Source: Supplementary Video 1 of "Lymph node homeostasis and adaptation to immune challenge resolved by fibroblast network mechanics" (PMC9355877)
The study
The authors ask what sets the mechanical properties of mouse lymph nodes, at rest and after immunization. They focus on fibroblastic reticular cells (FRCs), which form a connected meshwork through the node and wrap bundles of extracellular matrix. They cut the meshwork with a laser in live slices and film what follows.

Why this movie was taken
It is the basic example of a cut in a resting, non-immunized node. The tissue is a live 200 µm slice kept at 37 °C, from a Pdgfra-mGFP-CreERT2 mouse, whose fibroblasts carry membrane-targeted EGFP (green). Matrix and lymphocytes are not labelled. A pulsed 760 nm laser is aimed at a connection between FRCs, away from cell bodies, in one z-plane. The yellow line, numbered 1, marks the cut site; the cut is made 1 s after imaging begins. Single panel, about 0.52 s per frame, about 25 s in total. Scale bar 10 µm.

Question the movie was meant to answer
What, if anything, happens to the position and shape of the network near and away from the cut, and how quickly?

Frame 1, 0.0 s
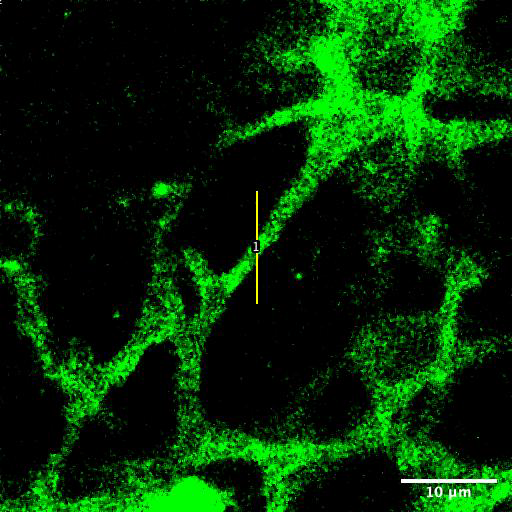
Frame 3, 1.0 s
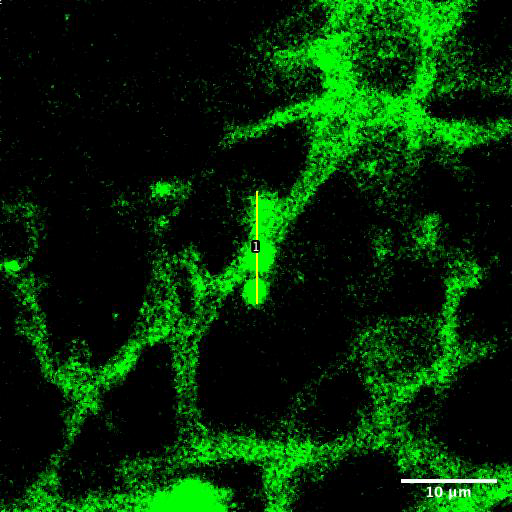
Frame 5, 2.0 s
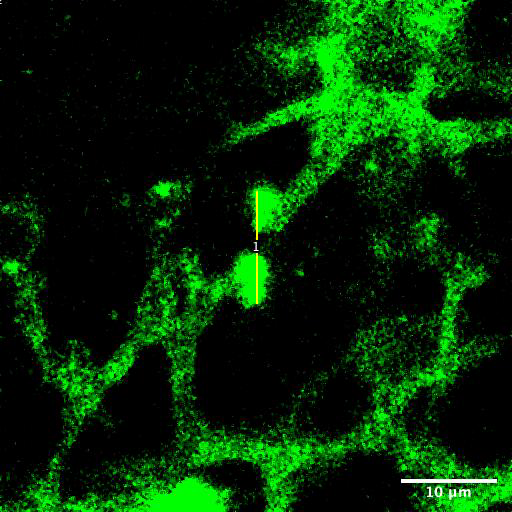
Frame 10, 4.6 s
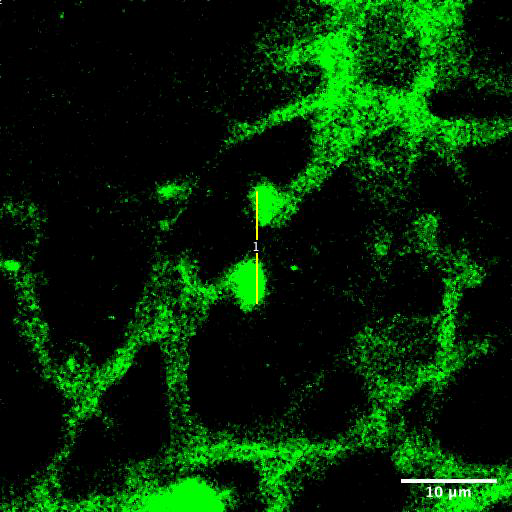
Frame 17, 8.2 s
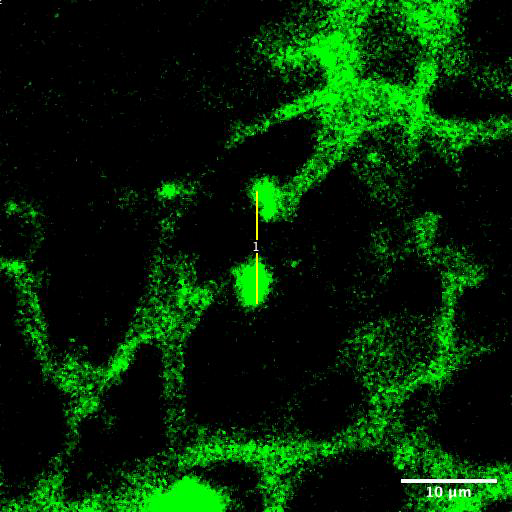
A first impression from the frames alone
A speck in the unlabelled, probably lymphocyte-packed space moves like a tracer when the strand is cut. Frames: the punctum is still before the cut. It then travels roughly 1.4 µm toward the upper-junction side and up to about 0.6 µm toward the cut strand's former line, mostly by 6-8 s, and then stays put. A fainter speck in the space beyond the lower branch point shows no comparable shift while it remains visible. The earlier notes followed only FRC strands and residue. Inference: the speck probably reports motion of the unlabelled cells and matrix, which would then be carried with the recoiling network or flow into the space left by the strand. If so, the packed cells move with the mesh and help to load it, and do not act only as static drag. It could instead be a membrane fragment tied to the upper FRC by an unseen tether, since part of its path parallels the upper junction's motion.

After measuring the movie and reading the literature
Speck beside the cut moves; meaning unclear
After a laser cut one lymph-node fibroblast strand, one tiny bright speck in the dark gap beside it moved about 1.4 micrometres, partly into the space the strand had left and partly along with one cut end, but other specks often stayed still and the film cannot show whether the unlabelled immune cells moved.

The dark pores between FRC strands should be packed with unlabelled lymphocytes. In this movie a small GFP-bright speck lies in a pore beside the cut, and the first reader took its motion as a report on those cells. That step cannot be tested here: lymphocytes are unlabelled, there is a single z-plane, and no uncut control was available. The other movies mostly speak against pores moving as a rule.

The speck's motion itself is real. It starts 5.2 µm from the strand, on the perpendicular bisector of the cut, and ends 1.4 µm from its start; plateau noise is 0.04 µm and it does not move between the two pre-cut frames. It moves 1.15 µm toward the vacated strand line by 6.6 s, also travels with the upper stump, then slides back about 0.5 µm in x. The upper junction moves nearly along the strand axis only, so the speck is not rigidly fixed to it.

Two parts of the first account fail. The speck does not stay put after 8 s. And the speck beyond the lower branch, probably its still comparison, moves about 0.9 µm outward with the lower stump while fading. In all, 2 of 4 pore specks here move quickly, and only 1 of 4 clearly toward the strand line. A speck 3.2 µm from the main one moves just 0.45 µm, so the pore does not move as one block, or the specks sit on different structures.

Of 5 other cut movies, 1 shows similar motion: in Video 13 two specks move 1.0 and 1.5 µm. In Videos 3 and 4 pore features 8-10 µm from the cut stay still while the strand recoils; Video 3 is the same resting condition. In Video 14 pale patches 10-12 µm away move at most 0.4 µm early on. Video 5 is dominated by drift.

The best explanation is ordinary mechanical release carrying a membrane speck (inference, about 50%). A dim FRC process is a serious rival (about 30%): no line to the upper stump shows in averaged frames, but one plane cannot exclude it. Laser damage (about 20%) also remains, as the cut line passes about 4 µm away.

The paper reports network recoil in all directions and pictures this cut in Fig. 1c, where the shift can be seen but is not mentioned. Its recoil plots follow the network only. PMC9355878 describes repositioning of the adjacent network. What is left is one speck's path: a small lead needing labelled lymphocytes and fast z-stacks.

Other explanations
(a) Fragment or bead on a dim FRC process or out-of-plane tether, about 30%. For: the label is fibroblast membrane; the along-axis motion parallels the upper junction; it explains why speck 2 and pore features in other movies stay behind. Against: no line to the upper stump (signal on it no higher than beside it); the bridge toward speck 2 has no clear peak; the two specks close from 3.2 to about 2.3 µm, so no rigid link. A slack or out-of-plane tether is not excluded.
(b) Laser damage (transient bubble or heating, or cells killed along the 11.6 µm line, then collapse), about 20%. For: the line passes about 4 µm away; bright residue; small outward step first. Against: inward motion lasts about 5 s; large along-axis part; the outward step is weak.
(c) Field drift: not the main cause. Left structures move under 0.2 µm; drift elsewhere is slow and leftward.
(d) Tracking noise: rejected. A brief focus change at frames 3-4 is not excluded but cannot give the later in-plane path.
(e) Rigid attachment to the upper junction: rejected.

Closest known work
PMC9355878 (opened, passages) is nearest outside the source: in vivo UV cuts of reticular strands give 'immediate recoil ... followed by a local repositioning of the adjacent network'. Same: release and nearby network motion. Differs: the passages read follow strands, not pore contents. PMC9355877 (source, opened): same cut, network recoil only. PMC10366990 (abstract only): a cut under tension induces recoil in surrounding regions; fly embryo. Searches found no paper tracking pore contents beside a cut FRC strand. What is left as new: the path of one speck (and a second with the lower stump) in one movie. Inward motion beside a released line of tension is the ordinary elastic expectation (established knowledge, not tested here).

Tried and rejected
Drift, tracking noise and a rigid link to the upper junction were tested and rejected. Tether search: nothing toward the upper stump, no clear bridge to speck 2. Automatic spot finding missed the main speck because overlay detection was too loose in that run; later tracks used hand-picked starts, so selection bias is possible. A supposed third Video 13 speck at (163,403) proved to be the edge of the one at (172,400). Network patches by the lower junction in Video 13 matched poorly (0.6-0.7, or lost), so 'moves with the network' there rests on a rough match plus one good patch that moved about (0.6,0.7) µm. Template matches on the lower branch, mid-strand edge and left process tip were unreliable and not used.

